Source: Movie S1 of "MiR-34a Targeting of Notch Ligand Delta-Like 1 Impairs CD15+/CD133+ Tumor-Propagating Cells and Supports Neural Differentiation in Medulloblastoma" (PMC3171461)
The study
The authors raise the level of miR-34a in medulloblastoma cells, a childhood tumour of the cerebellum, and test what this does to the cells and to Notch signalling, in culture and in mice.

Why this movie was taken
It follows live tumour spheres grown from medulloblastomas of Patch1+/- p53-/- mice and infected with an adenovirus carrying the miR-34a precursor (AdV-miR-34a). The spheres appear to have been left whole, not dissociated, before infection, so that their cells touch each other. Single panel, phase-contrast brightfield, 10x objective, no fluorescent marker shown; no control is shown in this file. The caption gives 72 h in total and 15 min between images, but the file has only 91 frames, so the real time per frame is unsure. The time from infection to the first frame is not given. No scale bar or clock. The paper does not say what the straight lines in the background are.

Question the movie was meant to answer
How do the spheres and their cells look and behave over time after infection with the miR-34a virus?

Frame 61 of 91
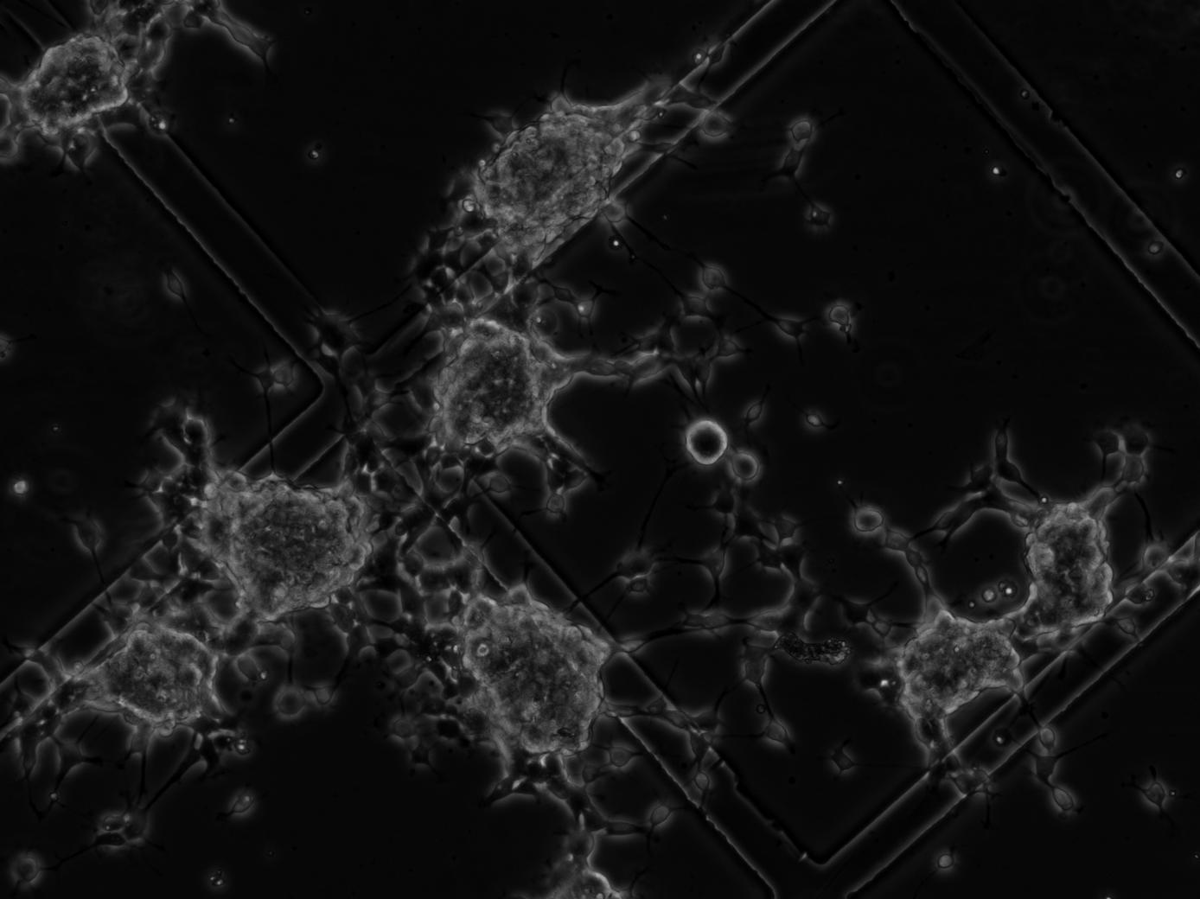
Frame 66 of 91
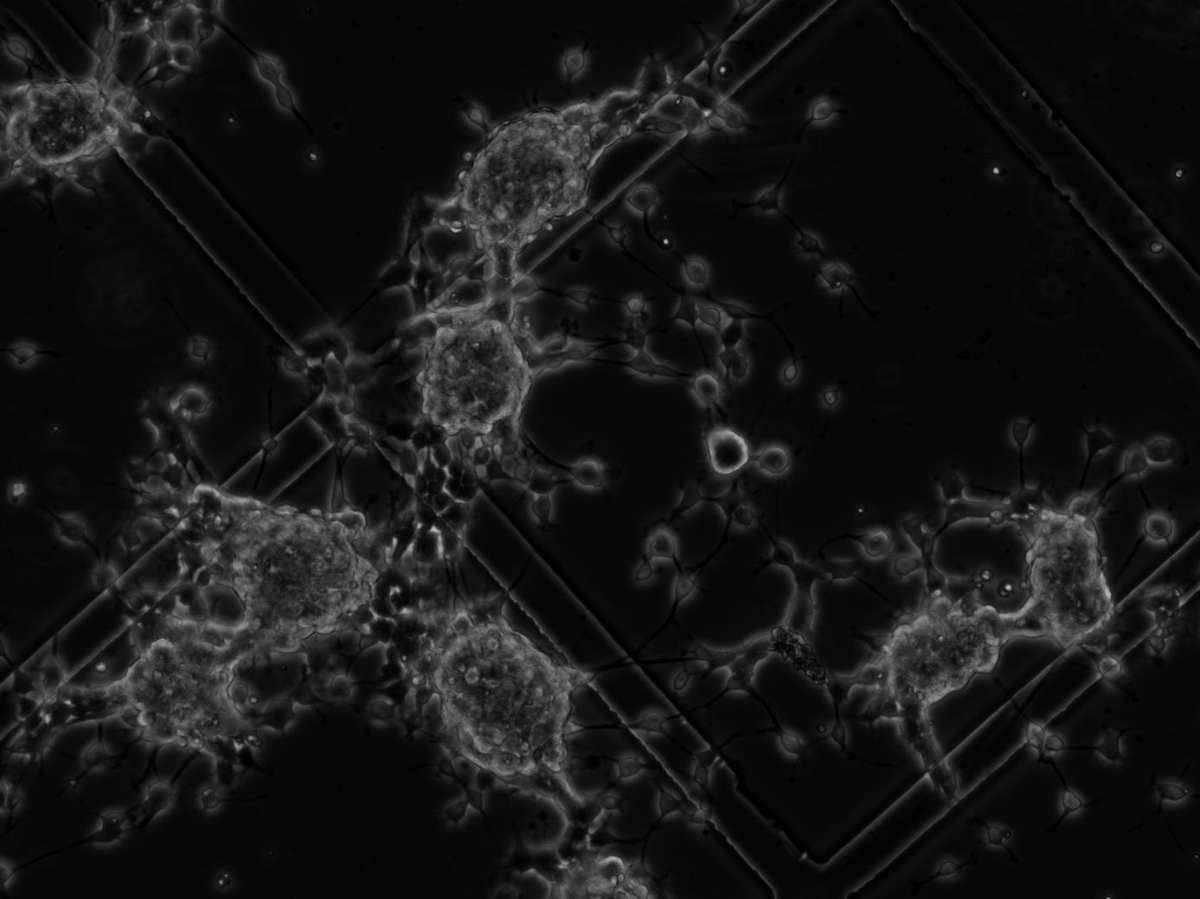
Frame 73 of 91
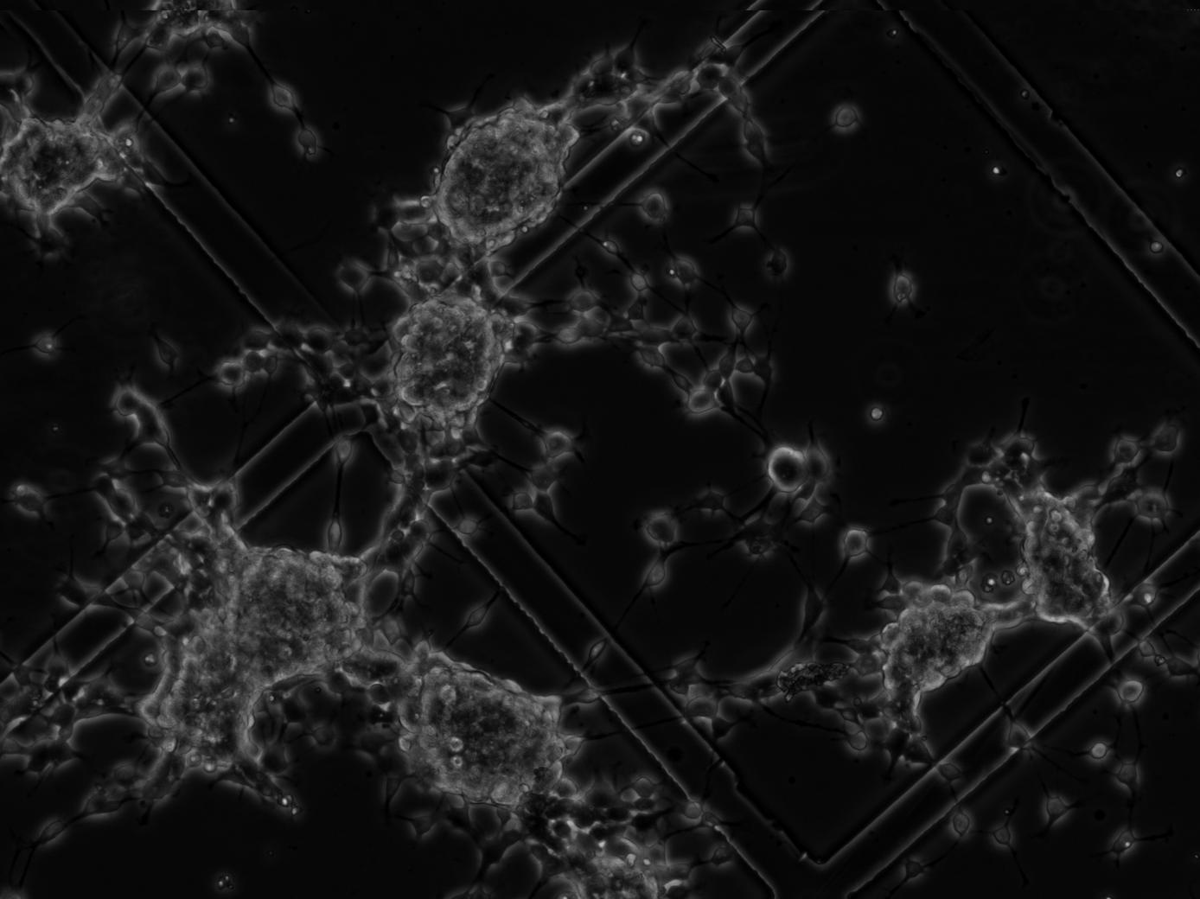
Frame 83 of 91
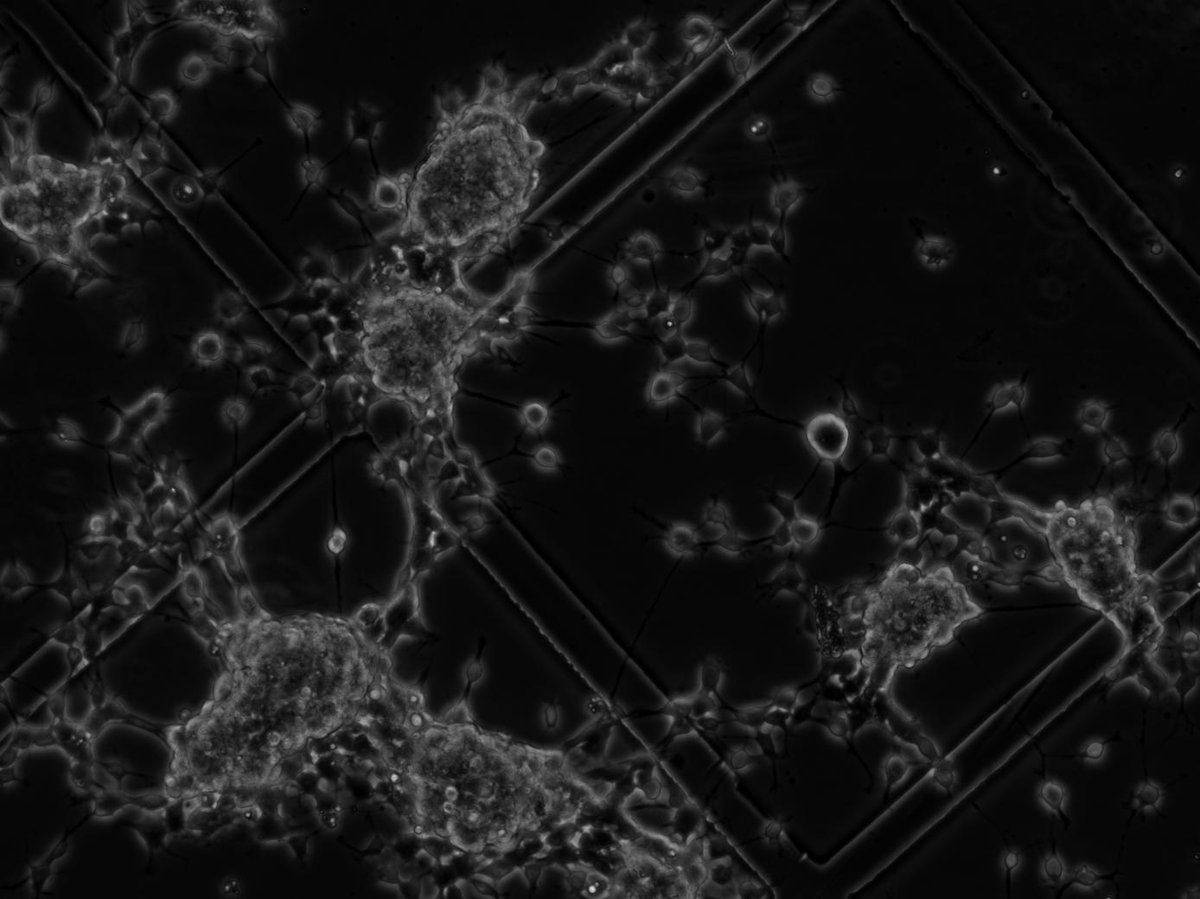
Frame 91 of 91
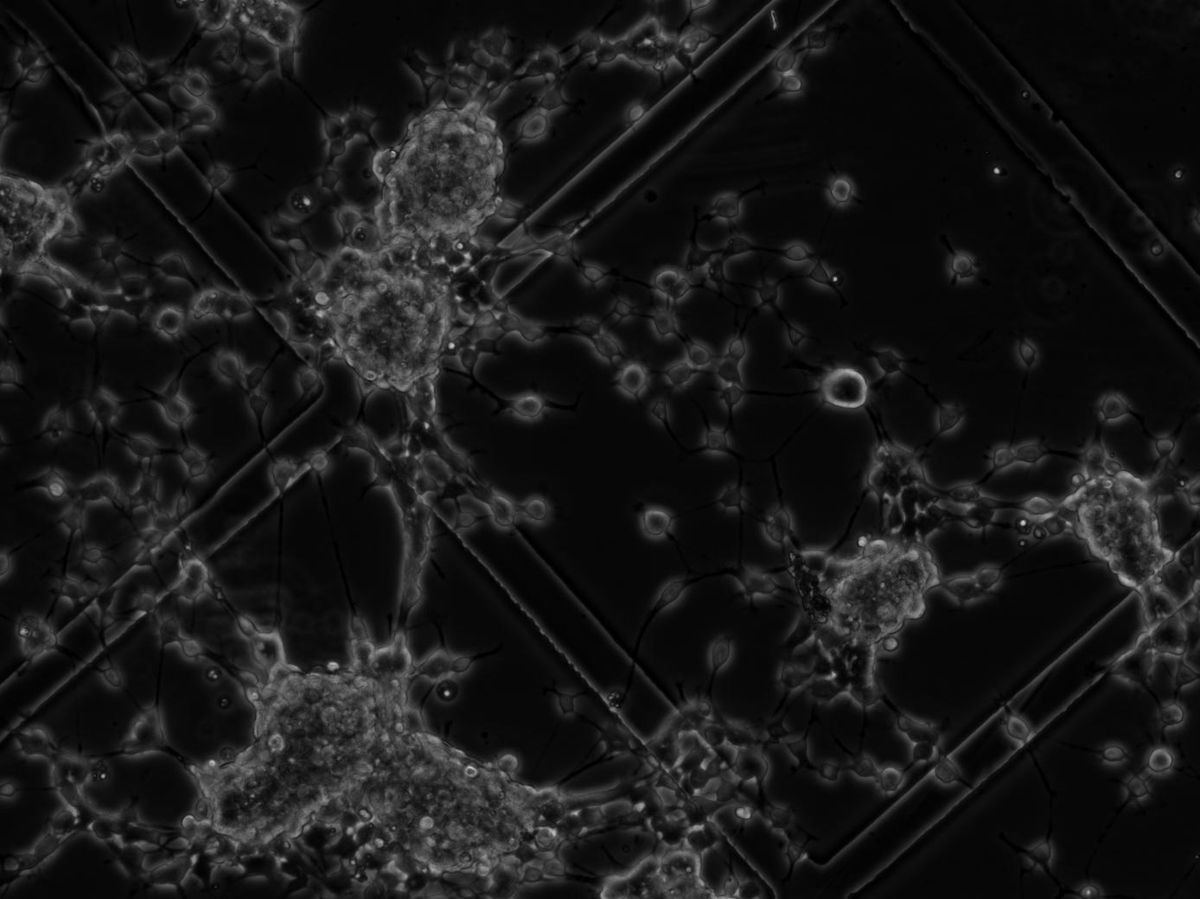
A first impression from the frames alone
The 'passing' of two somata could instead be a division on the process. Seen: one soma stops on the process, becomes rounder and brighter (frames 78-80), is a brighter two-lobed body at frame 83, two somata end to end at frame 85, and two somata moving apart at frame 88. The notes read this as a meeting because a slender second cell appears above at frames 81-82. In the contact-sheet frames alone, the sequence also has the order of mitotic rounding, cleavage along the process and daughter separation. Known: some migrating neuronal precursors divide while keeping a process. Inference: a division would mean that at least one process-bearing cell is still cycling, while an exchange would mean that cells can pass on one track. The two readings have opposite meaning for whether these cells have left the cell cycle.

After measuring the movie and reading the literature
Two cells meet on a thread; no division
What looked in sampled frames as if it could be a tumour cell dividing on a thin process is, in the full sequence of this one event, best read as two separate cells that meet, overlap for two frames and move apart.

First, what is missing: there is no nuclear marker, no known division in the movie as a positive control, no second movie, and the two bodies are not resolved in frames 83 and 84. The verdict covers one event.

In culture, cells leaving these medulloblastoma spheres move as somata along thin processes, as young cerebellar granule neurons do. The question was whether one event, read as two cells passing, might be a cell dividing on its process, and so still cycling.

The sampled frames allow that story; the full sequence does not support it. A round soma travels down the process from frame 71 and waits near the lower body at 79-81. It is compact from frame 77, with a steady area of 174-183 px, so it does not round up just before the event. A second, slender soma enters at the top and is seen in 4 of 4 frames from 79 to 82, at y about 430, 440, 490 and 530. At 82 it lies beside the round one. Frames 83 and 84 show one brighter body of 306 and 285 px. From frame 85 two somata part. Two enter and two leave, and neither is halved: the round one measures 171-204 px afterwards, the slender one 213-234 px before and 212-244 px after.

To save a division, the slender cell would have to cover about 80 px in one frame, against a largest seen step of about 50, and vanish into a rim that shows no new soma. The round cell would have to swell by some 70% in one frame and yield two whole-sized products. The lobed shape comes before the single body, the opposite of cleavage order. Chick granule precursors retract all processes before dividing (PMC6811643); here the body stays on a process, though it may be another cell's.

Against my reading: the merged body is smaller than the two cells' sum, so I must assume overlap. That its brightness comes from stacking is an inference; a second pair in the same movie also brightens on contact.

Whether the cells passed or rebounded is open. The shapes swap sides, which favours passing, but these cells change shape. I put passing at about 75%, rebound at about 21%, division at about 3%.

Nothing here says whether cells in this culture divide elsewhere. The source paper uses the movie to show differentiation; the passages, captions and figures examined do not treat this event.

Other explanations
(1) Meet and rebound with both cells swapping shape, about 21%. For: smaller displacements; A changed from tear-drop to round at 71-77, so shape is not a fixed label. Against: both cells must swap shape, within 83-84. Not excluded; still not a division.
(2) B enters the lower body between 82 and 83 and A then divides, about 3%. For: lobed body at 83, compact bright body with a dark centre at 84, two somata at 85; two unresolved frames; merged area smaller than the two-cell sum. Against: B would need about 80 px in one frame, its largest seen step being about 50; no new soma at the rim; A would have to grow from 176 to 306 px in one frame; the products (171 and 212 px at 85) are each as large as a whole cell before, not half; the lobed frame comes before the single body, the wrong order for cleavage; the products differ in shape at once.
(3) Fusion then splitting, under 1%: nothing for it beyond the unresolved overlap.
(4) Focus or display artefact, under 1%: outlines are sharp in neighbouring frames and drift is small.

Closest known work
Nearest: PMC6811643 (opened, passages read). Chick cerebellar granule precursors with long processes still divide, but retract all processes and round up first (16 of 16 live divisions; no process in anaphase or telophase). Same: likely lineage counterpart, process-bearing cells. Differs: here two cells were present beforehand, and the body stays on a process at 83-84 (which may belong to another cell).
PMC2766073 (opened): zebrafish granule cells migrate in chains with intense contacts and rests. Same kind of homotypic contact; in vivo, non-tumour, no pair passing found in the passages read.
PMC2780296 (opened): SVZ neuroblasts move in stable chains, show exploratory motility and change shape dramatically, which is why shape alone cannot prove identity here.
PMC9427104 (opened): links granule precursor migration to cell-cycle exit; no passing or division on a process in the passages read.
Left as new: nothing for the division claim. One pair of cultured tumour cells meeting on a process is at most an example of ordinary neuronal-type migration.

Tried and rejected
Radial first-minimum outlines and rim-to-rim widths leaked into the halo and were dropped. Dynamic-programming outlines were accepted on overlay for A and the merged body, not for B. Watershed was accepted on overlay for B at 81, 82, 85-88 and rejected for A and the merged body; at 82 and 85 B is cut at the contact, so those two areas are least sure. A search for compact bright somata gave five tracks and no clear division; with no known division as positive control, it is not evidence that mitosis is absent. A second encounter in the same movie (frames 44-49, x 780-810, y 380-420) shows two small cells coming together, side by side with one brighter at 47, then separating; whether they swap is unknown, so the count for passing stays at 1 likely event.

